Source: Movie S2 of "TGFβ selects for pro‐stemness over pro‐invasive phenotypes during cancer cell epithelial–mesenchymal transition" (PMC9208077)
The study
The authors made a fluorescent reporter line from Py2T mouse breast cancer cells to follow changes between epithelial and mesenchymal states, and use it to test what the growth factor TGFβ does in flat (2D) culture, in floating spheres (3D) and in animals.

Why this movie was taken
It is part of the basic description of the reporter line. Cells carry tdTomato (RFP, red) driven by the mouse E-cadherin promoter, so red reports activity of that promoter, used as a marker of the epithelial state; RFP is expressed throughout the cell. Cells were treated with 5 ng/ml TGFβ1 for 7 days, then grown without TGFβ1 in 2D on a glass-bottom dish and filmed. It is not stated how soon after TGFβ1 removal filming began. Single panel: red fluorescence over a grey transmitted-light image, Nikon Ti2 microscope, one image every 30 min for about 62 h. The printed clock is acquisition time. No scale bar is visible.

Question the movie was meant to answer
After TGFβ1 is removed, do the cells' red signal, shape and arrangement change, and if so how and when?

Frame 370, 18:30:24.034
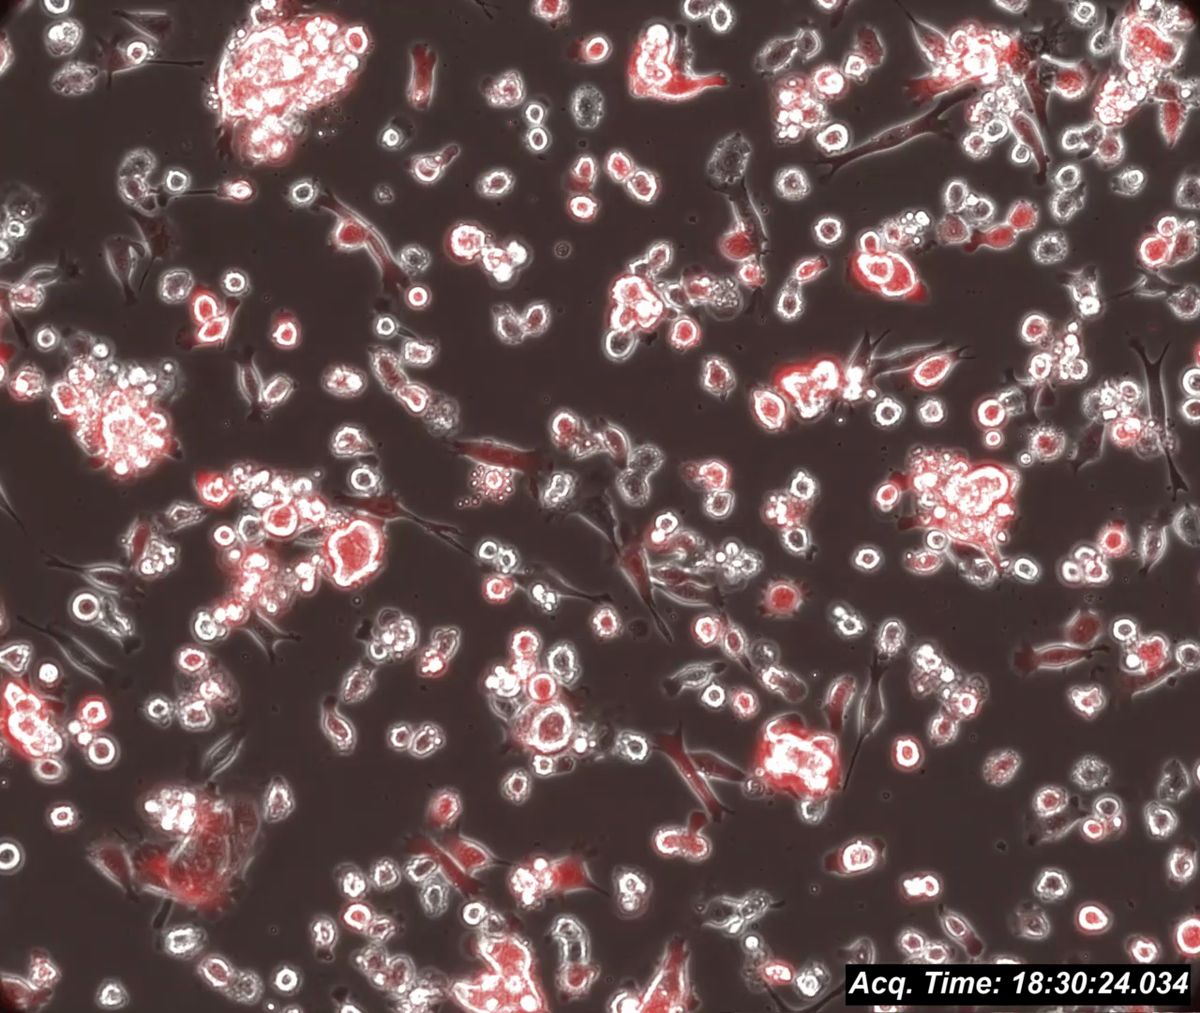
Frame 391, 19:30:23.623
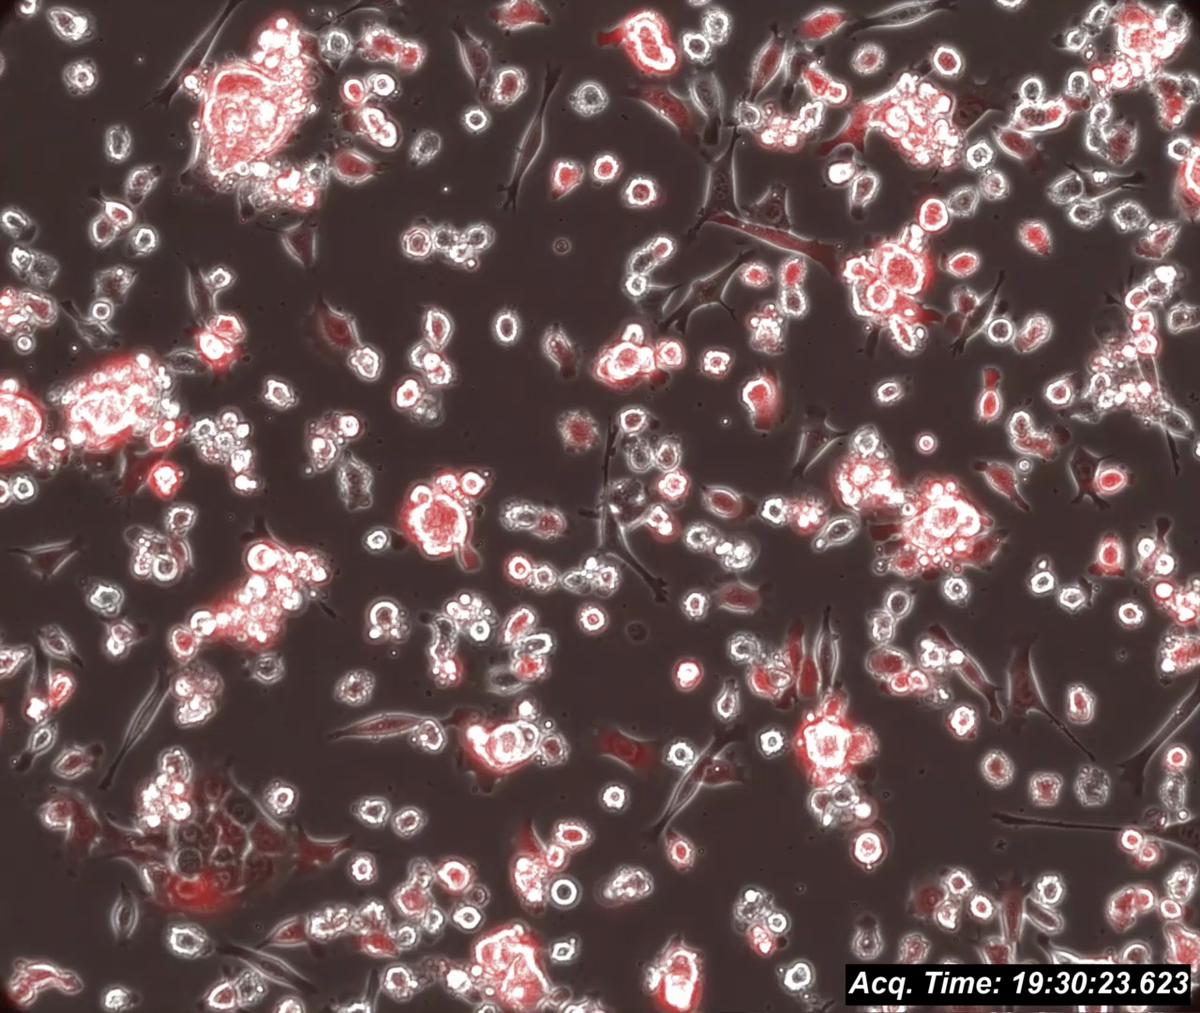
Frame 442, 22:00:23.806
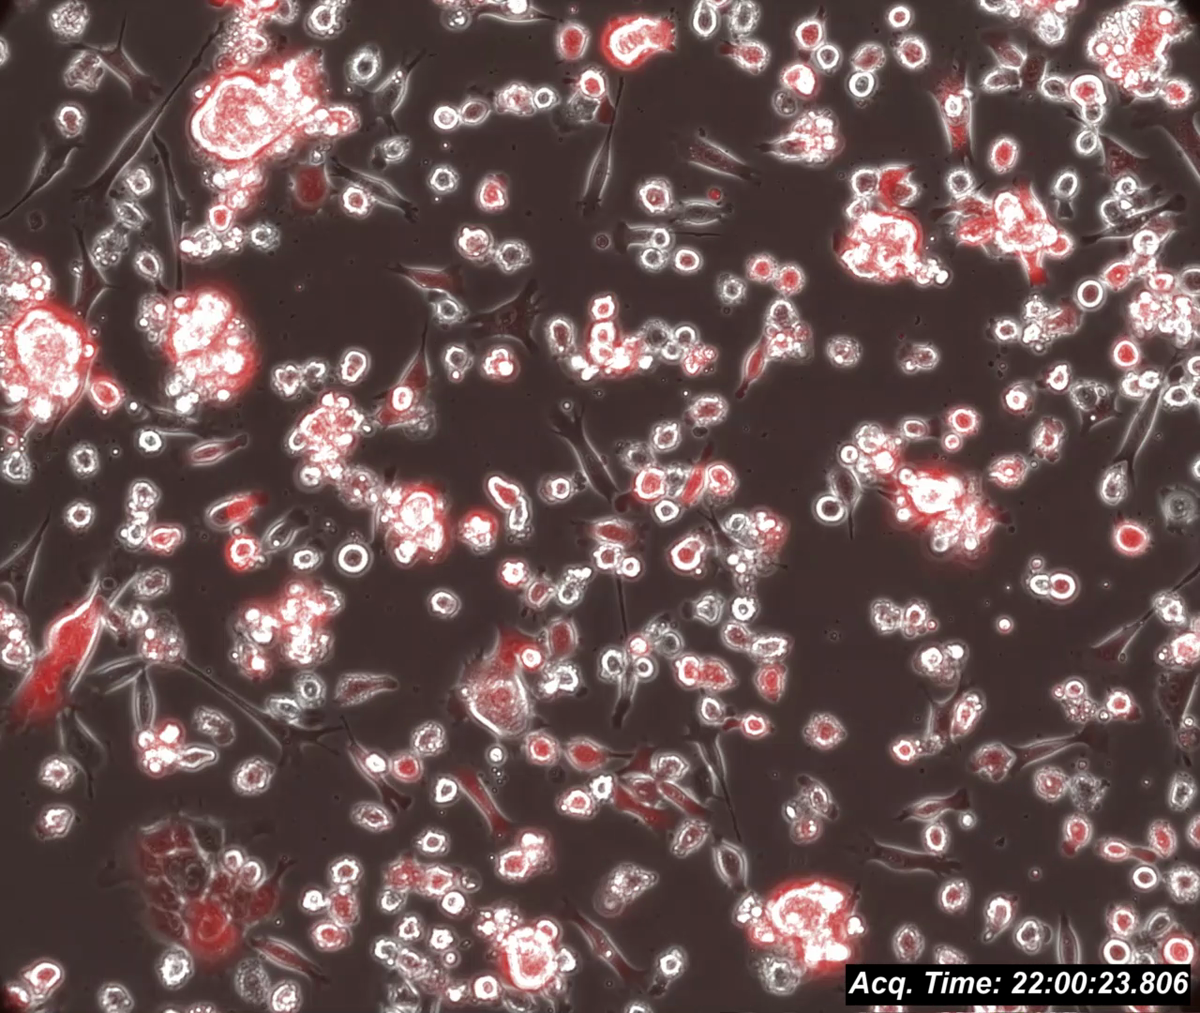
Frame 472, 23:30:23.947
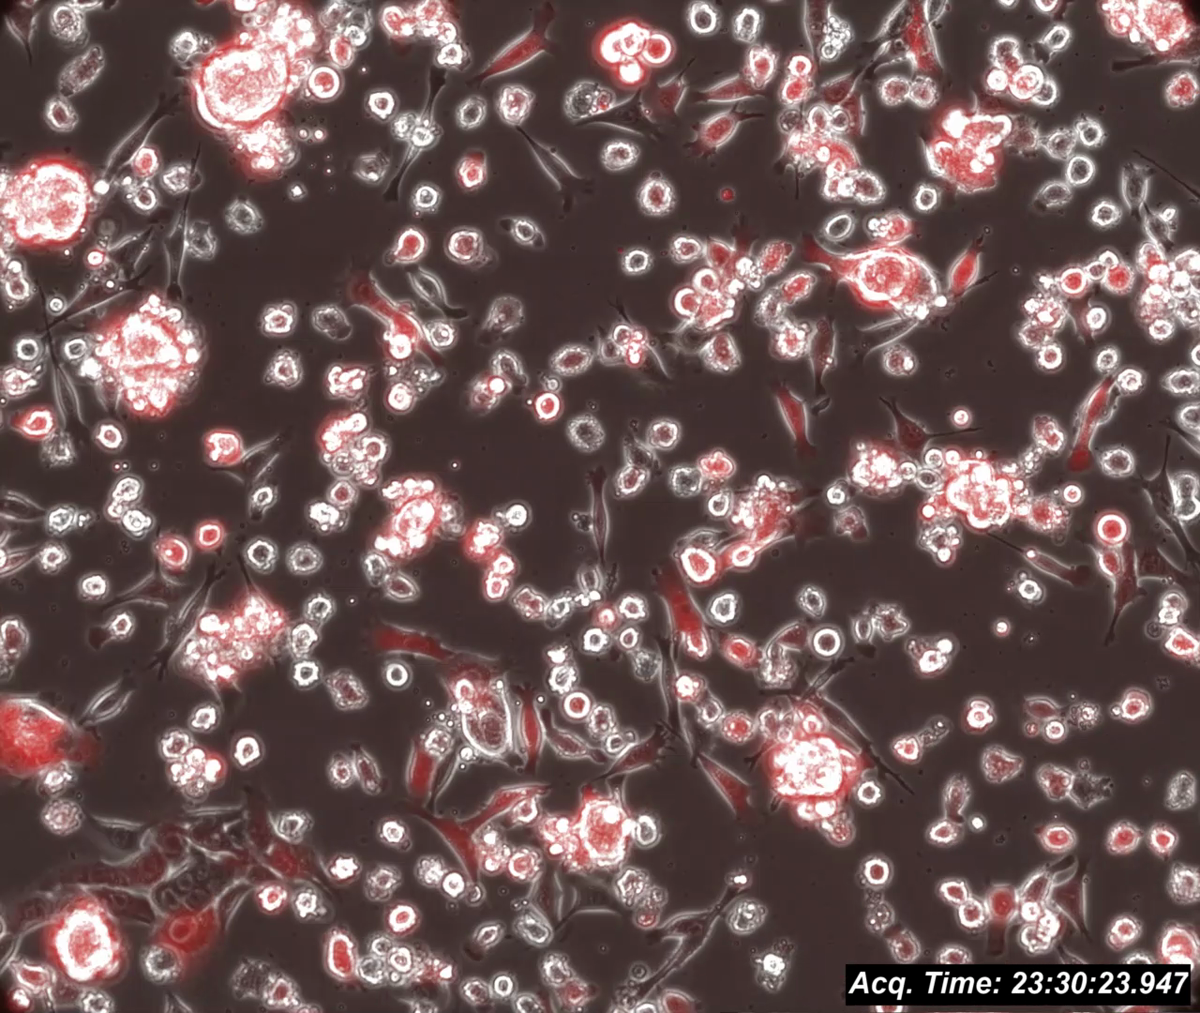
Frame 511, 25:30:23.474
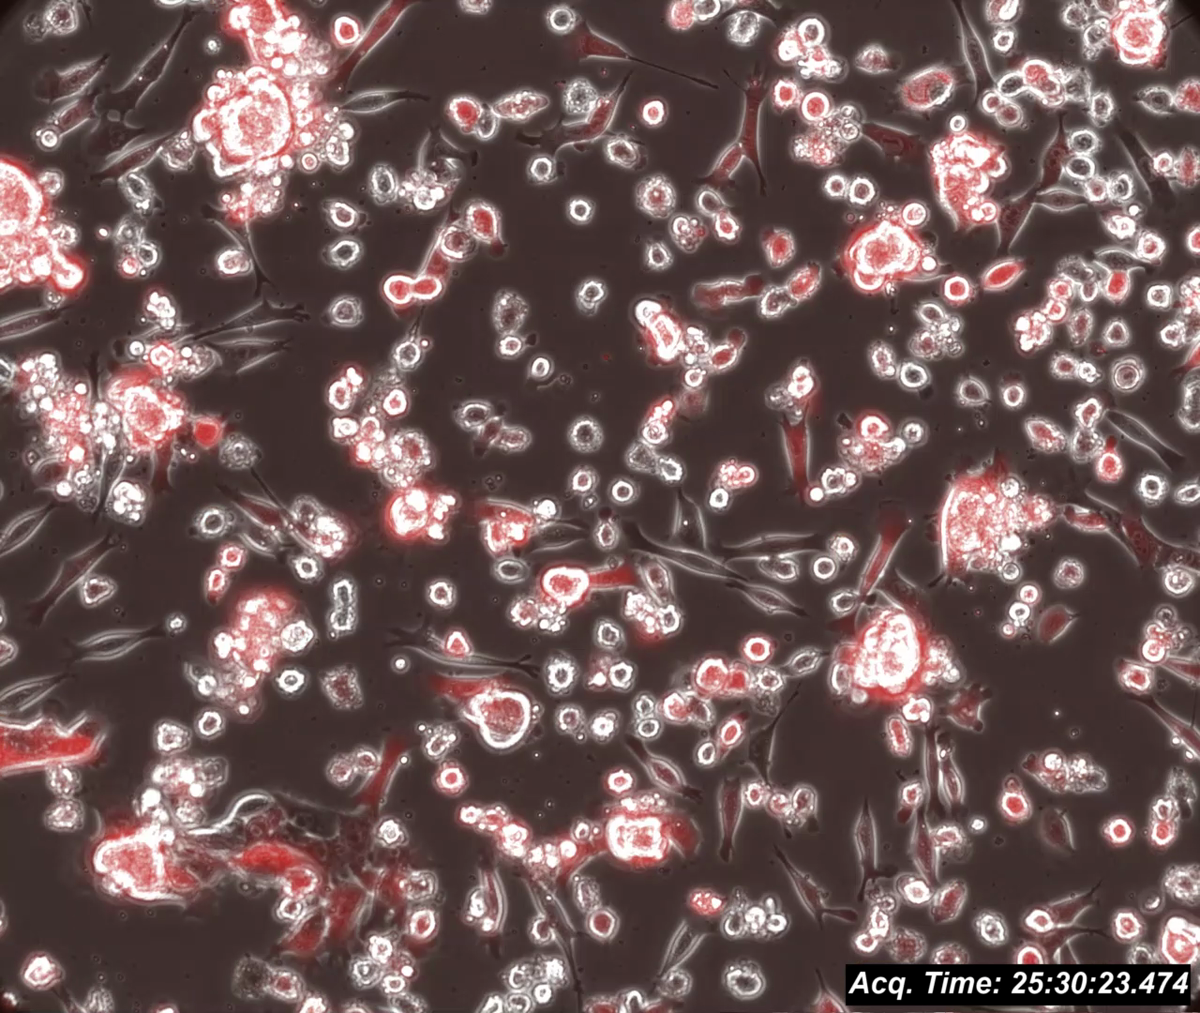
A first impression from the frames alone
Sheets form when compact multicellular clusters open onto the glass, one after another, rather than by visible in-place conversion of spread spindle cells. Seen in the frames: the lower-left groups open from about 32 h, the left cluster unrolls from 34 h, the right mass opens from 41 h with its upper neighbour, and the upper-left mound flattens between 53:30 and 59 h. Before this, labelled cells mostly gather in refractile mounds. Established: tissue spreading depends on the balance of cell-cell tension and substrate adhesion, often described as wetting and dewetting. Inference: reversion may pass through a cohesive 3D stage, with each cluster crossing its own attachment threshold. The staggered timing argues against one global cue such as a medium change. The large upper-left mound opens last, so size alone does not seem to promote spreading. Small patches also spread outside these clusters, so the route need not be exclusive.

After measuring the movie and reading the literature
Red cells pile up, then reopen as sheets
In one filmed field after the growth factor was removed, a bright mound of red breast cancer cells flattened onto the glass at all five places named, but at three of the five a flat red patch was already there, so sheets do not come from opening mounds alone.

The tests that would decide cause are missing: there are no never-treated plated cells, no second field, and no single-cell tracking. What follows is one field.

When TGFβ is removed, Py2T cells regain E-cadherin and become epithelial. The first reader proposed that sheets arise when compact clusters open onto the glass, one after another. A bright mound does flatten at five of five named sites, though the upper-right one only partly by 44.5 h. The right mound is the clearest: round until about 33 h, edges spreading from 34 h, flat cell outlines by 41 h. Individual windows reach half of their maximum flat red area between 34 and 55 h, so the stagger is real. Across the field, compact bright area peaks near 27 h, and flat red area grows about ninefold between 30 and 60 h.

But mounds are not the whole source. At three of the five sites a flat red patch came first or joined in. The lower-left sheet follows a crawling flat island present by 8-11 h, the left strap includes a flat blob that had just rounded up, and the upper-left mound had a flat skirt by 30 h. A sixth, upper-centre sheet extends while separate spread cells lie against it. At two of six sites a cluster clearly goes from flat to round and back within a few hours, so opening is not a one-way threshold.

Several measurements go against a mound route. New sheet area is near mounds only 1.1-1.8 times more than area predicts after 30 h, and not clearly so earlier. A looser mound mask never falls, and compact area partly recovers after 48 h. Sheets that began as mounds count as existing sheet, which weakens the first test in both directions.

The reading I keep, as inference, is a shifting balance between cell cohesion and grip on glass, with growth and joining adding area. Neither force nor adhesion was measured. Recovery from plating, or growth of cells already red at frame 1, could explain much of it. In Movie S3 red spheres stay round and shed unlabelled cells, so the opening is not repeated there.

The paper uses the movie only for the return of epithelial expression; Fig. 1 shows endpoints, and nothing found describes mounds. Spheroid spreading as wetting is known, and clustering at the start of epithelial conversion is known in kidney progenitors. What remains new is the reversible piling and reopening during TGFβ withdrawal, in a single field.

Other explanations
(Not exclusive.) (1) Ordinary recovery from plating and crowding, unrelated to reversion: about 50% as a substantial contributor. For: many round cells and red clumps at frame 1; start time after plating not stated. Against: spindles present throughout and compact mounds grow for about 27 h rather than flatten at once. Decisive test, never-treated plating, missing.
(2) Sheets grow from cells already red at the start (selection and growth, not conversion): about 40%. For: red groups at frame 1; red-high cells in TGFβ-treated 2D culture in Fig. 6C; mobile red islands at 8-20 h. Against: nothing decisive.
(3) Spread cells converting and joining as the main source: about 25%. For: upper-centre sheet; 38-58% of late new area beside sheet and not near a mound. Against: mound flattening at 5 of 5 named sites.
(4) Focus or display artefact: under 5%. Bright halos clip and hide red, so part of the flat-red rise is unmasking; but cell outlines change and three thresholds agree.

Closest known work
Nearest opened: PMC12442610 (passages), breast cancer spheroids spreading on fibronectin-coated glass into a monolayer by active wetting. Same: compact cell mass flattens collectively. Differs: pre-made spheroids with induced RAB5A, no TGFβ withdrawal. PMC11463967 (passages): kidney progenitors cluster by cadherins early in mesenchymal-epithelial conversion. Same: aggregation first. Differs: tissue, signal, and no later flattening in the passages read. PMC3492491 (passages): same parental line, reversion over about 18 days; no route through mounds in the passages read. Not opened: PMC10690954 and PMC5691206, abstract openings only; Douezan 2011 and Pérez-González 2019, seen only in a reference list. Left as new: only the piling-up, reversible rounding and reopening in flat culture during TGFβ withdrawal, seen in one field.

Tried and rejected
Attribution script first returned nothing; rerun at half resolution, giving only weak mound enrichment. Loose mound mask includes unlabelled clumps and never falls. 'Size does not promote spreading' not accepted: 5 sites, and the upper-left skirt reaches 25% of maximum by 30.4 h. My earlier wording of a field-wide turn at 30-33 h is withdrawn: right and upper-right windows do not follow. About 126 distinct images underlie 1,259 file frames, so repeats were removed. Literature searches found no report of the same route.

